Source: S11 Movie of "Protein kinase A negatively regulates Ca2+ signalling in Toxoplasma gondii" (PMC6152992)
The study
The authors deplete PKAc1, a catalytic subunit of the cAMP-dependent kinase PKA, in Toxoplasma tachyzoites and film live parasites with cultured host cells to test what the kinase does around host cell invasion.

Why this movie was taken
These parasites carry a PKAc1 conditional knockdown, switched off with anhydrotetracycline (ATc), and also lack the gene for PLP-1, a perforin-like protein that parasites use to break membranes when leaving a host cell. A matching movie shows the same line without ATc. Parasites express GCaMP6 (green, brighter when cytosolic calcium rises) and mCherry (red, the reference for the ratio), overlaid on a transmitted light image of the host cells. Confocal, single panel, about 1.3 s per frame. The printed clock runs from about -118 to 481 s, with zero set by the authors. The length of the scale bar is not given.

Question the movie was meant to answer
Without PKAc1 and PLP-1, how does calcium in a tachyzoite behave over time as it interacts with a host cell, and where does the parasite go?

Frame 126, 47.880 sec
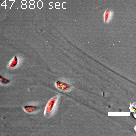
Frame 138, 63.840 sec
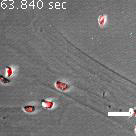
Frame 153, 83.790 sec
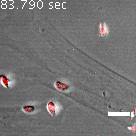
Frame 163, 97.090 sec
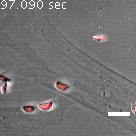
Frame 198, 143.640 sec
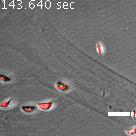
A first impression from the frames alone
Calcium comes down during entry, then returns to a low plateau for about three and a half minutes. Seen: the GCaMP6-to-mCherry ratio falls from about 0.6 to about 0.05 during probable entry. It climbs to about 0.15 from about 32 s, holds there, and eases after about 250 s. The former partner on the surface and the still slim parasite read near zero, so a field-wide imaging change is unlikely. Established: calcium normally has to settle after invasion. Inference: without PKAc1 the first clearance may be intact while the later holding-down step fails, for example through a continuing store leak or renewed cGMP/PKG drive. A partial set-point defect differs from a surge that simply never ends. Limits: one cell, ratios from a compressed overlay, and a change in body shape and focus at the onset.

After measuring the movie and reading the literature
Calcium dips on entry, then partly returns
In one parasite the calcium signal drops as it enters the host cell and then partly comes back, but the paper already plots this same cell doing that, and unaltered parasites also dip and partly return.

A tachyzoite without PKAc1 and PLP-1 enters the host cell at the lower edge of the field. Its green signal collapses within about ten seconds of the authors' time zero and partly returns half a minute later. The first reader took this as intact first clearance followed by failure to hold calcium down. The tests that would settle that (raw ratios, an insensitive sensor, inhibitors after entry) cannot be run here.

The event is in the pixels of this one cell. The display ratio falls from about 0.6 to 0.05, then averages 0.12 between 32 and 100 s, a rise of 0.076 (0.062-0.116) that exceeds later fluctuation in the same cell and survives removal of saturated pixels. The steady plateau is softer than described: the ratio drifts down, nearly vanishes at 360-415 s and recovers. The former partner rises briefly at the same time, and focus and brightness change, so a shared imaging component is likely.

The source paper already plots this cell. Fig 6Bii and S9 Fig show a fall to about 72% of maximum during entry, a step to about 85-90% around completed invasion, then a long plateau. By the authors' measure calcium stays high, and the cell is their example of failed dampening. The overlay's zero is probably a black level well above resting signal, making a modest dip look like near-complete clearance (inference).

The return is not peculiar to PKAc1 loss. By eye, 7 of 7 published traces of the matched line without ATc pass a minimum and end higher, about 3 of 7 with an early step. Among 12 depleted traces, a quick dip-and-step is clear only in this one, and neither of the other two ATc-treated knockdown movies measured shows it. Against my reading, the matched untreated movie shows no significant rise before 100 s in its overlay, and its later rise barely exceeds its own fluctuation; the trace shows why, since the cell is then below the display floor (inference).

One loose end remains. The published trace peaks near 400 s, when the overlay is at its dimmest green and another parasite touches the cell. Background or a neighbour may have affected that trace. The cause of the return is untested, and nothing here separates store leak, PKG drive or a changed resting level, the last already proposed by the authors. I score it low: real in outline, already plotted, and not evidence for two-stage control.

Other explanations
(1) Two-stage regulation: clearance independent of PKAc1, later holding-down dependent on it. For: this one cell's dip and quick step. Against: 1 of 12 published traces of this condition, 0 of 2 other ATc-treated knockdown movies, a published fall only to about 72%, and returns in 7 of 7 untreated traces. About 6%. Mechanism untested. (2) Imaging change only (focus, rounding, saturation, compression near the display threshold). For: the partner rises briefly at the same time; brightness and saturation change. Against: step persists in unsaturated pixels, is about twice the partner's, and appears in the authors' five-plane ratio. About 10% as sole cause; likely a contributor. (3) Published trace distorted by uncorrected background or a touching parasite, so true calcium fell much further. For: the overlay loses over 90% of its signal; the 400 s trace peak coincides with contact. Against: an overlay black level gives the same picture. Cannot be decided; compatible with the best explanation being right about the return. (4) Store leak or renewed PKG drive: nothing in the movie tests it; Figs 7-8, by their text, show higher resting calcium and greater BIPPO sensitivity in populations.

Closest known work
Nearest: PMC6152992 (source; opened): same cell, same trace; PKAc1 loss impairs calcium dampening and raises resting calcium. Left as new: only that the dip-and-return is not commented on in its text, which is a matter of wording. PMC4850295 (passages opened): GCaMP and PKG-driven store release; no calcium trace across invasion in the passages found. PMC11321763 (passages opened): cites Jia 2017 and Uboldi 2018 for PKA C1 preventing premature exit; no post-invasion calcium trace in the passages read. PMC9624417 (not opened; abstract): calcium and cyclic nucleotide feedback at egress. Jia et al. 2017 was not returned by the search.

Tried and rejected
Repeated frames: none among neighbours. Red saturation as the whole cause: the step persists in unsaturated pixels. Field-wide green change: ring background flat and slightly negative, though the partner rises briefly. Merging with the touching parasite at 32 s: separate by then. Positive control: the same mask finds two clear troughs in S9 and the fall near 300 s in S12. My own earlier statement that controls rise only slowly was too strong: about 3 of 7 untreated traces step up early; withdrawn.

